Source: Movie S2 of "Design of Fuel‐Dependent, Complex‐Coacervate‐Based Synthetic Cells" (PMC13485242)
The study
The authors design short arginine-containing peptides that a carbodiimide fuel (EDC) converts to a short-lived, positively charged form able to bind polyanions; it hydrolyses back to the starting peptide. They test how peptide sequence affects the resulting droplets. There are no living cells.

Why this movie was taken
It is cited where the authors examine the tryptophan peptide W5 (Ac-GRGRWD-OH) with the RNA polyuracil (pU). Their standard pU conditions appear to be 20 mM peptide, 5 mM pU and 80 mM fuel; the file gives no conditions of its own. It is a single-panel confocal time-lapse. The dye is probably sulforhodamine B, used for the matching figure, which stains the droplets; the false colour runs from black through purple and orange to pale yellow with rising intensity. The printed clock runs from 03m46s to 22m06s, presumably since fuel addition, over 215 frames (about 5 s apart if evenly spaced). Scale bar 5 µm.

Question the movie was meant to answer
How do the number, size, shape and internal appearance of the peptide–RNA droplets change, if at all, over the fuel cycle?

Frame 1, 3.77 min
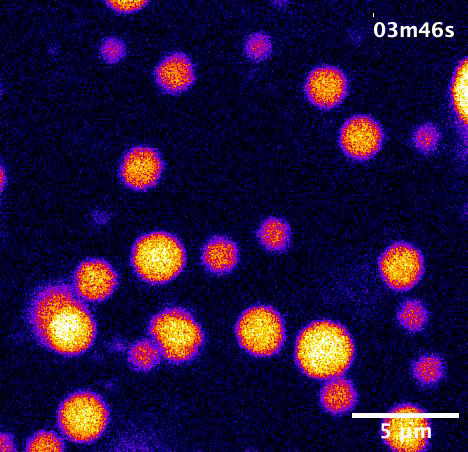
This is a cell-free model of a membraneless compartment. The W5 peptide carries two arginines, balanced at rest by the two carboxylates of its terminal aspartate. In related chemistry, EDC closes such an aspartate into a cyclic anhydride, which removes both negative charges and leaves the peptide at about +2. It can then bridge the phosphates of polyuracil, and peptide and RNA separate together from solution as a complex coacervate. Tryptophan probably adds stacking and cation–π contacts. Water hydrolyses the anhydride, so droplets should persist only while fuel keeps pace with deactivation. The movie tests how they grow, fuse, reorganise or dissolve as that balance shifts.

At 3 min 46 s the system is already phase-separated, which suggests that activation has outpaced hydrolysis. The droplets, about 1–3 µm across, hold far more of the dye, probably sulforhodamine B, than the dark surroundings. Most have round outlines, as expected of a liquid with surface tension, and their interiors show no resolved vacuoles or solid cores. Several touch, and one pair overlaps; this could be early fusion or one droplet lying above another. Smaller droplets look dimmer, perhaps because the optical section catches less of them, so brightness alone does not show a different composition.

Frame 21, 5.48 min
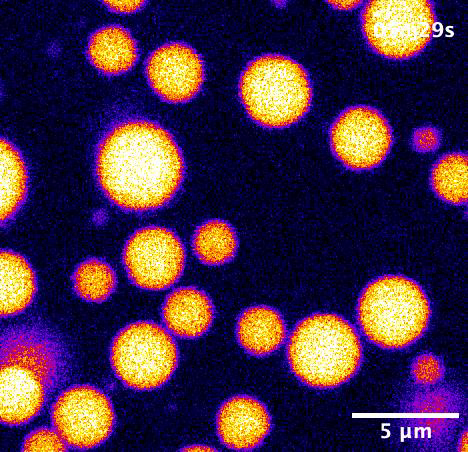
The droplets are coarsening, mainly by coalescence. The upper-left droplet grew from about 2 µm to about 4 µm across in two abrupt jumps, the first after a blurred, out-of-plane droplet appeared beside it. Toward the right, a neighbouring pair gave way to one droplet about 3.4 µm wide, larger than the pair's combined volume, so further droplets probably joined from above. Hazy arrivals elsewhere suggest that dense coacervate is settling onto a layer resting near the glass. The overlapping pair in the first frame also became one round droplet, which favours fusion.

Several isolated droplets stayed nearly the same size, arguing against strong uniform condensation or Ostwald ripening as the main source of growth. Merged droplets were already nearly round when next sampled, so peptide–RNA contacts, probably including tryptophan's, still rearrange within seconds to tens of seconds. Interiors remain without resolved vacuoles, and no droplet is clearly dissolving, so fuel-driven activation probably still sustains the phase.

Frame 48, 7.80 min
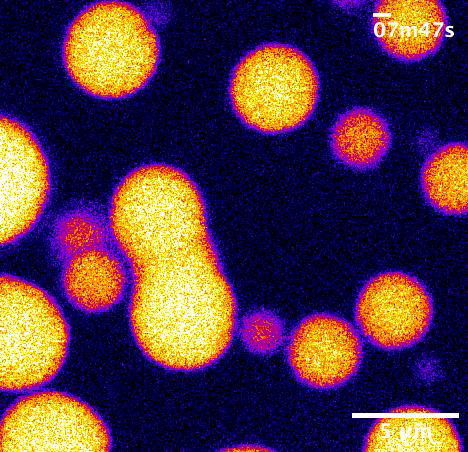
Coalescence continues to concentrate the peptide–RNA phase into fewer, larger droplets. A cluster below the centre fused into a single elongated body by 6 min 15 s and was already round, about 4.5 µm wide, in the next frame 5 s later; a trio near the top rounded up just as fast. Surface tension therefore still outpaces internal resistance, and peptide–RNA contacts have not visibly gelled.

By 7 min 47 s two large droplets, separated by about 3 µm at 7 min 22 s, are caught mid-fusion as a dumbbell with a broad neck. A third, hazy droplet had come down into the gap between them at 7 min 42 s, so it probably bridged the pair and supplied the neck, while the upper one was drawn toward its partner. Dye is continuous across the neck, without a resolved internal boundary.

Smaller droplets dimmed together in one step between 7 min 27 s and 7 min 32 s while large ones gained sharper edges, so the focal plane was moved up; this was not dissolution. Settled droplets that did not fuse kept their diameters and hardly shifted, less than about 0.1 µm between most frames, as if stuck to the glass. Fuel loss is not yet evident.

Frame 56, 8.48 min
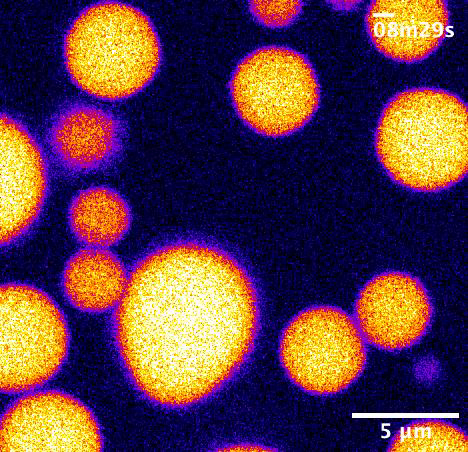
Surface tension finished the large fusion quickly: the dumbbell shortened to a slightly oval body within about 6 s and was nearly round by 8 min 3 s, about 6.4 µm across. Rounding on that scale within seconds shows that the peptide–RNA network still flows.

Droplets arriving from above the focal plane keep feeding growth. One drifted in hazy, sharpened, touched the large droplet at 8 min 23 s and had merged by 8 min 29 s, leaving it egg-shaped and still relaxing. Another came down into the gap between two droplets on the right; five seconds later all three formed one peanut-shaped body, and five seconds after that a single droplet nearly 5 µm wide lay there. This repeats the bridging at 7 min 42 s: droplets fixed on the glass fuse when a newcomer spans the gap between them.

Yet two small droplets have stayed apparently touching, one of them also beside the large droplet, for roughly 25–35 s without fusing. Residual surface charge or slow drainage of the liquid film between them may delay coalescence. Isolated droplets keep their diameters, so net dissolution is still not evident.

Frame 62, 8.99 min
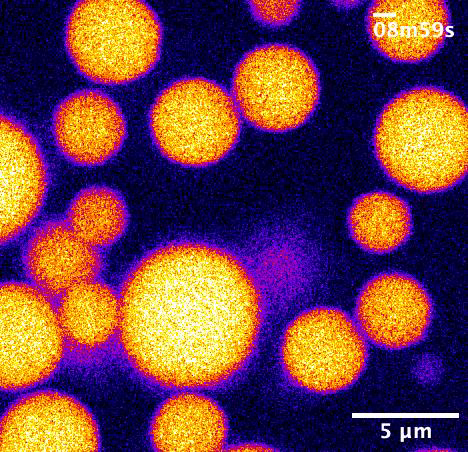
Supply from above is now outrunning coalescence, so the imaged layer is gaining droplets. At least four settled into focus, mostly about 3–4 µm across, most sharpening from haze within 5–10 s, and more are arriving beside the large droplet and among the small ones to its left. None clearly fused in the plane.

Some settled droplets also begin to move. The one at upper left had stayed within about 0.1 µm for more than two minutes; at 8 min 39 s it jumped by about 1 µm and has wandered since, while the large droplet and the pair to its right remain fixed. Its grip on the glass has apparently weakened, or newcomers jostled it loose.

The coacervate itself still flows: the egg-shaped droplet was nearly round within 5–10 s and is now about 6.5 µm wide. The holdup therefore probably lies at the surfaces, before the films between droplets rupture. One newcomer brushed the small droplet below it, then the larger one above, and left both. Another moved off its first neighbour and has rested against a second for about 10 s. The two small droplets noted earlier also separated, so that contact was reversible. Weak surface charge or slow film drainage would explain this, though some may only appear to touch because they sit at different heights.

Isolated droplets keep their diameters and smooth interiors, with no sign of fuel exhaustion.

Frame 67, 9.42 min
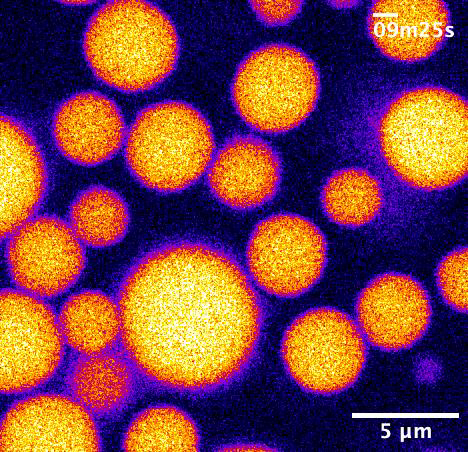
Droplets kept arriving from above, but none clearly fused in the plane over these 26 s, so slow coalescence now looks general. A newcomer about 3.7 µm wide sharpened within about 6 s beside the large droplet, drifted off, then touched it again without merging. Another settled between the two upper droplets, which had parted, and did not fuse them. Arrival of a third droplet, which bridged pairs at 7 min 42 s and 8 min 13 s, is therefore no longer enough.

Contacts were short-lived. The left droplet of that upper pair met its upper neighbour for about 10 s, detached, and came to rest against a smaller one. On the right, a small droplet touched the larger one above for a similar time and left. Such easy separation, and drifts of over 1 µm, suggest weak adhesion and thermal jostling, with surface charge or a lubricating film probably blocking fusion. With no merger to relax, internal fluidity went untested. Steady diameters and unbroken interiors still show no net dissolution.

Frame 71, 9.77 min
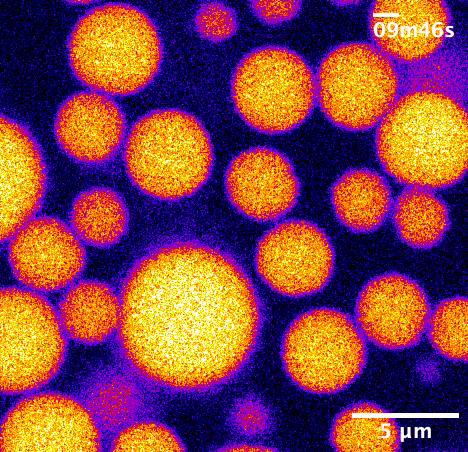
The droplets still collect in the imaged layer without merging, so the block on coalescence has now lasted more than a minute, since the last clear fusion at 8 min 29 s. One newcomer, about 3.8 µm wide, came into focus within about 10 s in the gap at the upper right and settled against or very close to three neighbours, yet no neck had formed 5 s later. A smaller one, about 2.6 µm, lodged below the largest right-hand droplet with the same result. Contacts show no clear flattening, and several pairs met and parted again, which fits weak adhesion.

Fusion was quick little more than a minute earlier, so something at the surfaces may have changed. As activation shifts the ratio of cationic peptide to RNA, droplets could gain like charge; alternatively, the films between larger droplets drain more slowly. The movie cannot separate these. In a related peptide–polyuracil system, fusion also became less apparent before vacuoles formed (PMC7560875).

Below the large central droplet, one droplet blurred and dimmed, more likely leaving the focal plane than dissolving, since focused neighbours kept their diameters and smooth interiors.

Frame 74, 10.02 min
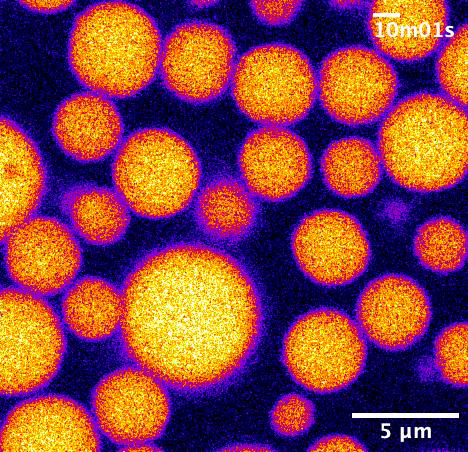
The coacervate layer gains droplets from above without any clear fusion in the plane, so delivery and coalescence remain uncoupled. Droplets of about 3.5 µm sharpened within 10–15 s in the gap near the top and beside the lower left of the large droplet; another entered at the right edge, and a smaller one is coming into focus above the large droplet. The hazy objects below the large droplet at 9.77 min have also sharpened, which supports loss of focus over dissolution.

Adhesion remains weak: the small droplet lodged beneath the largest right-hand droplet left within about 5 s, its neighbour then moved against that droplet without merging, and a central one drifted nearly 2 µm. The upper row now touches or nearly touches as four separate droplets.

The first interior change appears: the big droplet at the left edge shows a small dim spot at 9 min 56 s, and it is still there, clearer, at 10 min 1 s. Persistence in one place makes noise unlikely, so this is probably a first dilute pocket, though an inclusion passing through focus is not excluded. Steady diameters still argue against net dissolution.

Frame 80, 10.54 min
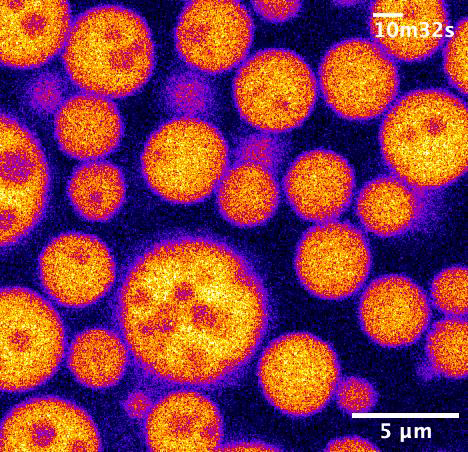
The coacervates have begun to separate internally, forming vacuoles. The dim pocket in the left-edge droplet grew to over 1 µm across and a second opened below it. The large central droplet first turned patchy at 10 min 11 s, then held several discrete pockets within about 15 s; most other affected droplets followed from about 10 min 22 s.

Hydrolysis is probably now lowering the cationic peptide content, so each droplet holds excess water that separates as dilute phase inside it. Related peptide–polyuracil droplets also form vacuoles partway through the fuel cycle, attributed to deactivation inside with hindered escape of RNA and peptide (PMC7560875). Larger droplets generally respond first, as expected if their cores lie too far from the surface to expel that material by diffusion. Size is not the whole explanation, since one droplet under 3 µm has a pocket while several 3–4 µm droplets on the right look uniform.

Outlines remain round without clear shrinkage, and the two most vacuolated droplets may have swollen slightly. This is internal reorganisation, not yet net dissolution; coalescence remains blocked.

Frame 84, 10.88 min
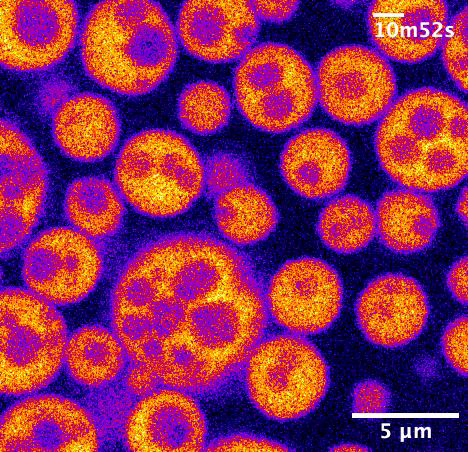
Internal phase separation has spread through almost the whole population, so the earlier uniform droplets on the right were delayed rather than exempt. Most of them opened pockets between 10 min 42 s and 10 min 52 s, which suggests a shared chemical cause: hydrolysis is probably draining activated peptide everywhere, leaving each droplet too weakly bound to hold its water.

The pockets grow quickly and stay mostly rounded, as dilute liquid within a liquid would. The largest in the central droplet doubled to about 2 µm, and a lower droplet went from two pockets to one larger one, through merging or loss of the outer one. A droplet arriving from above on the right already carried a pocket, so resting near the glass is probably not required.

Vacuolated droplets kept or slightly increased their diameters; the central one is now about 7.2 µm. Water is therefore being trapped faster than it escapes. Two droplets of about 2.4 and 3 µm still look uniform, though another under 3 µm is clearly hollowed. Neighbours still do not clearly fuse.

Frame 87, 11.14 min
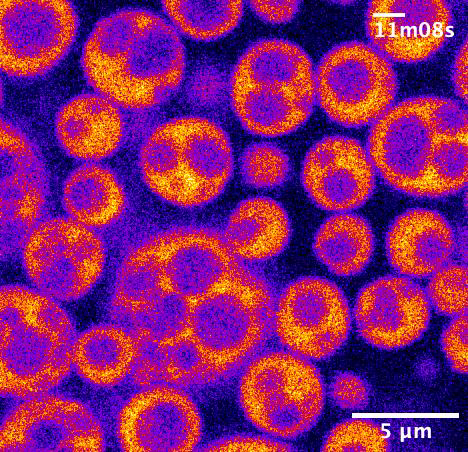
The droplets are turning into shells as their vacuoles enlarge and merge. In the large droplet at the upper right edge, two of four pockets joined by 10 min 58 s, and the resulting vacuole grew to roughly 2.5 µm across by 11 min 8 s. The coacervate is therefore still fluid enough for the dense walls between pockets to rupture within seconds, although the dilute films between neighbouring droplets still do not clearly give way.

The 3 µm droplet at upper left, uniform earlier, opened a pocket by 11 min 3 s, so it too was only delayed; the 2.4 µm one left focus before it could be judged.

The remaining dense phase stays bright while several droplets widen slightly, consistent with trapped water displacing coacervate rather than general dissolution. The vacuoles remain brighter than the surroundings, perhaps from retained dye or RNA, or light from dense phase above and below.

The large central droplet has lost its round outline and dimmed on one side. Its shell may be thinning or venting, but a tilted or shifted section could look similar.

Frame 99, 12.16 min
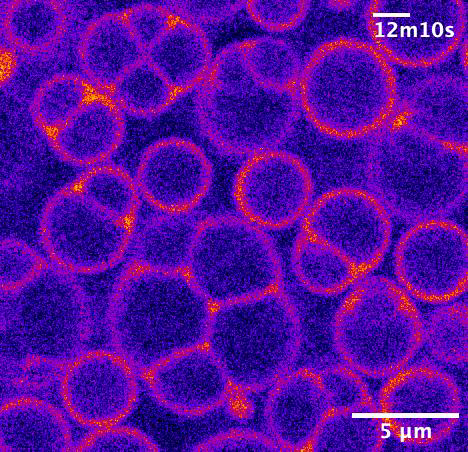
The coacervates have swollen into thin-walled shells, and those whose vacuoles did not merge now resemble small foams. One droplet in the upper row went from a thick ring to a rim about 0.5 µm thick while widening from about 3.7 to 4.4 µm. Much of its thinning could therefore be the same dense phase stretched around more water, although fainter rims leave room for material loss. Water entry is probably osmotic, driven by RNA, deactivated peptide and ions trapped inside, as hydrolysis weakens binding.

The dense phase still flows: crescents drained into more even rims over about 40 s, and coacervate gathers where walls meet, as liquid does in foam. The upper-left clusters each arose from one droplet, not from fusion. The large central droplet likewise became a multi-compartment body roughly 9 µm across, so my suggestion that it was venting looks wrong. Vacuoles have dimmed close to the surroundings, so their earlier glow probably came partly from dense phase above and below.

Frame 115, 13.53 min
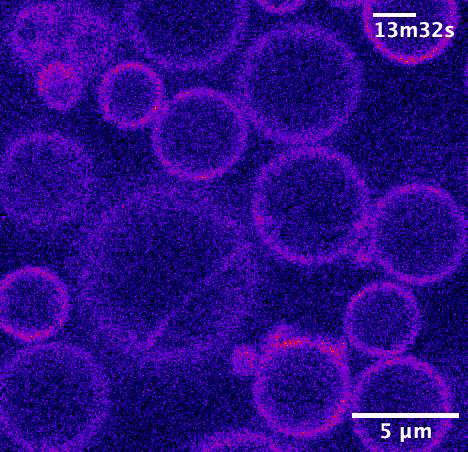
Water uptake and loss of internal walls turn the foams into larger, mostly single-chambered shells, and the first shells now give water back. In the two-chambered droplet on the right, the wall was intact at 13 min 11 s; 5 s later only two bright stubs remained at the rim, and by 13 min 32 s they had largely merged into one round shell. Surface tension therefore still retracts a broken wall within seconds, although a thick cap on the shell below it persisted for about 50 s. The large central body lost partitions stepwise, although a faint line suggests that one wall survives outside the focal plane.

A shell in the upper row widened from about 4.4 to 5.6 µm, doubling its enclosed volume at a nearly constant 8 nm/s in radius, probably through continued osmotic entry. Two others reversed. A small shell at upper left shrank from about 3.6 to 2.8 µm between 13 min 16 s and 13 min 27 s, losing about half its volume, and the thick-capped shell fell from about 5.1 to 4.4 µm within 5 s as its cap broke into lumps projecting outward. Sudden venting is likely, though no pore is resolved.

Rims are distinctly dimmer across the field. Stretching explains part of this; hydrolysis probably also releases peptide and RNA, but bleaching and focus contribute. Neighbours still do not clearly fuse.

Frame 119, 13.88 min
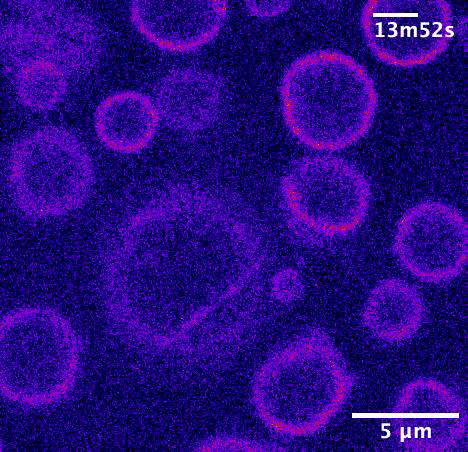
Deflation now spreads to the larger shells, one after another, reversing their swelling. The right-hand shell of the upper row fell from about 5.6 to 4.9 µm within 5 s, then to 4.4 µm, losing roughly half its enclosed volume. The one at the right edge held near 4.6 µm until 13 min 42 s, then dropped to about 3.7 µm by the next frame. Rims sharpened and brightened as these shells shrank, which argues against off-centre sections.

Such abrupt, staggered losses suggest that osmotic stretching opens a transient pore, vents the vacuole and lets the fluid coacervate reseal; no pore is resolved, and all remain hollow. In DNA droplets, growing vacuoles vent by opening a pore at the surface (PMC10275875). A shell right of centre shrank while showing a second chamber, with a bright fragment just outside that may have been expelled; its partition then gave way to an uneven rim.

Rim recovery shows that the earlier dimming was largely stretching, with less permanent material loss than I allowed. The small upper-left shell and the formerly thick-capped one, which shrank before 13 min 32 s, barely changed further. The central body's partition, now sharp, did survive.

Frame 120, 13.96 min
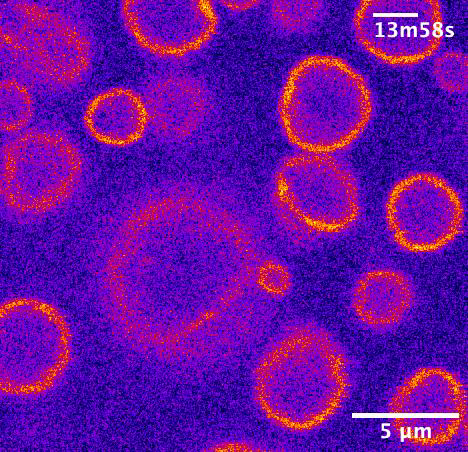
The shells hold their volumes over these 6 s, so the deflation seen just before has paused rather than spread. The upper-row shell stays near 4.3 µm and the right-hand one near 3.6 µm, and neither refills nor collapses, as expected if any pores have resealed and water re-enters slowly. Every shell, the haze and the surrounding solution brightened together within one frame, so this is almost certainly a detector or laser adjustment rather than renewed peptide activation or dye uptake. Absolute intensity cannot be compared across this step.

The stronger signal reveals that the roughly 1.5 µm droplet beside the central body has a dim centre, so hollowing probably reaches even small droplets. The central body keeps its partition, which now looks more curved, perhaps from unequal pressure or a shifted section. The right-hand shell drifted over 1 µm; slight kinks low on its rim could be a remnant wall or scan distortion. No neighbours clearly fuse.

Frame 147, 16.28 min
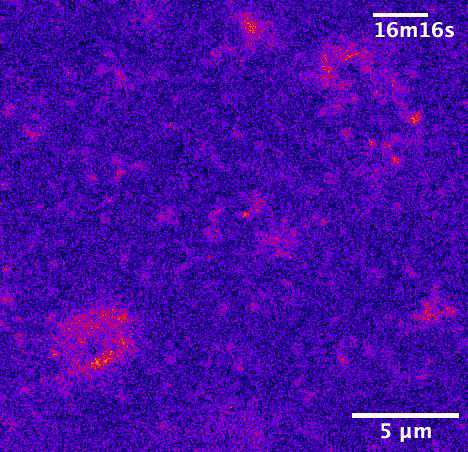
The compartments are now disassembling: their shells shrink, tear open and disperse, probably because hydrolysis has left too little cationic peptide to hold polyuracil in a dense phase. Deflation and tearing overlap. The upper-right shell fell from about 4.3 to 3.6 µm by 14 min 44 s while staying closed, yet a shell below and right of the central body already carried ragged projections at 14 min 13 s and was a shapeless patch by 14 min 39 s. A small shell at upper left had opened by 14 min 28 s and was a fragment soon after. By 15 min 4 s most shells had gaps and the central body's rim was patchy. The upper-right shell stayed closed longest, turned angular by about 15 min 10 s, gapped near 15 min 40 s and opened into a V by 15 min 56 s.

Unlike the broken walls seen earlier, these angular shells and arcs neither reseal nor round up over tens of seconds; my earlier picture of pores resealing no longer holds at this stage. Interfacial tension may be vanishing as the phases become alike, or the remaining coacervate may have stiffened. Related droplets are more fluid at lower fuel (PMC9400878), which favours the first, but W5 may differ.

By 16 min 16 s only faint specks and ragged patches remain, plus one hollow body at lower left that apparently drifted into focus. Widespread fragmentation in place argues against focus loss.

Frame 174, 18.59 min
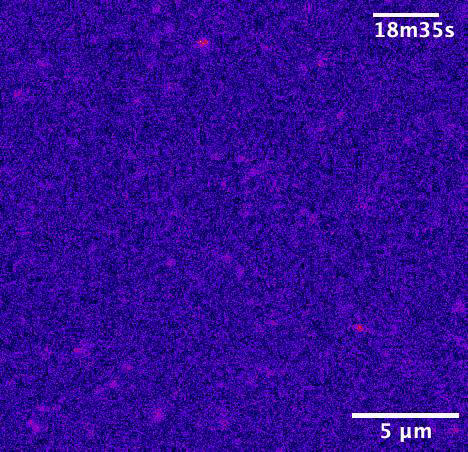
The last visible compartment has come apart, and the system has returned almost to a single dilute phase, as expected once hydrolysis outlasts the fuel. The hollow body at lower left, about 4 µm across, had split into a bright arc and weaker pieces by 16 min 37 s. By 17 min 3 s it was a thin, broken curve among fragments, by 17 min 28 s faint patches, and by 18 min 10 s nothing of it could be recognised.

Its pieces faded without rounding up or rejoining. Such rapid dispersal argues against lasting hardening and fits vanishing interfacial tension, although a weak gel losing its peptide crosslinks would look similar.

Only scattered submicron specks remain, at different places from frame to frame, so they are probably mobile remnants or small tryptophan-peptide aggregates. Polyuracil and deactivated peptide presumably now lie dispersed in solution. Some material may have left the plane, but no haze suggests large droplets nearby.

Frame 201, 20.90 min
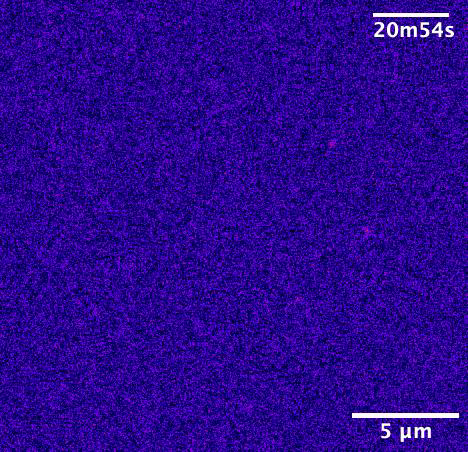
The last peptide–RNA remnants are clearing, leaving essentially one dilute phase. About ten to fifteen clear submicron specks around 18 min 35 s, among fainter ones near the noise, thinned to about five or six by 19 min 22 s and to two or three by 20 min 3 s; two weak ones at 20 min 54 s are probably stragglers drifting through the plane. They thin out without visibly growing or clustering, so they look more like fragments still losing activated peptide than stable tryptophan-peptide aggregates, which weakens that earlier alternative. Settling or diffusion out of the thin optical section could also remove some. The surrounding signal falls by only about 9% as the specks vanish, so bleaching alone is unlikely to explain the loss.

No new droplet nucleates, which suggests that any remaining activated peptide is below the level needed to condense polyuracil. Compartment loss therefore appears nearly complete about 21 min into the cycle, although the movie cannot show whether all fuel is spent or whether fresh EDC would restart it.

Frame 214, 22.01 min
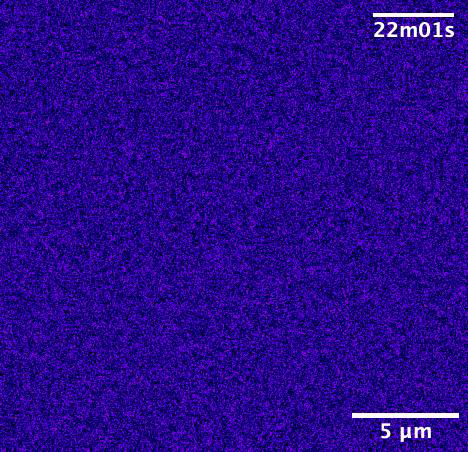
The peptide–RNA system stays in a single dilute phase over this last minute. The two weak specks at 20 min 54 s were gone from their places by the next frame, and only a few isolated faint ones cross the plane afterwards, near 21 min 4 s and 21 min 25 s and perhaps at 21 min 15 s and 21 min 51 s; by 22 min 1 s none stands out from the noise. Each appears in a single sampled frame at a different place, so they are more likely last remnants diffusing through than new droplets nucleating.

The absence of regrowth suggests that activated W5 remains below the level needed to condense polyuracil, presumably because hydrolysis has returned most of it to the resting peptide. The uniform remaining signal fits dye now spread through the solution, though part of it is detector background. Within this plane, the cycle has run from fluid, fusing droplets through vacuolated shells to dissolution, leaving no lasting aggregate in view; residual fuel and material settled elsewhere remain untested.

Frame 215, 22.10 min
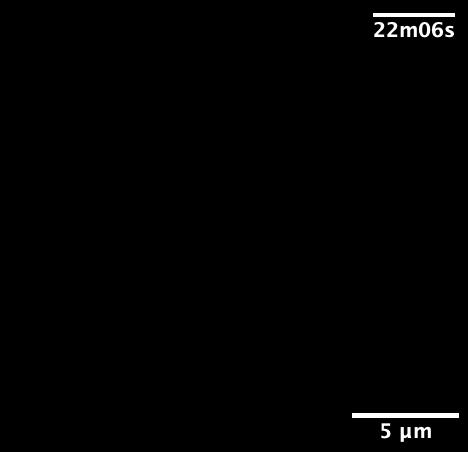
The peptide–RNA system cannot be read at this time point, so its last known state is the single dilute phase at 22 min 1 s. Within one 5 s step, the whole field loses not only the dye signal but also its noise. Dissolved dye could not bleach or leave this completely and uniformly, and chemical deactivation of W5 would redistribute the dye rather than abolish its fluorescence. An empty final frame or stopped acquisition is much more likely.

Nor does this frame show how much of the earlier uniform signal was dye and how much detector background, since it is probably not a true dark measurement. The conclusion therefore rests on the preceding minutes: visible droplets had vacuolated, broken apart and dispersed by about 20 min, and none re-formed in this plane through 22 min 1 s. That fits hydrolysis having outlasted activation, though fuel and peptide states were not measured here.

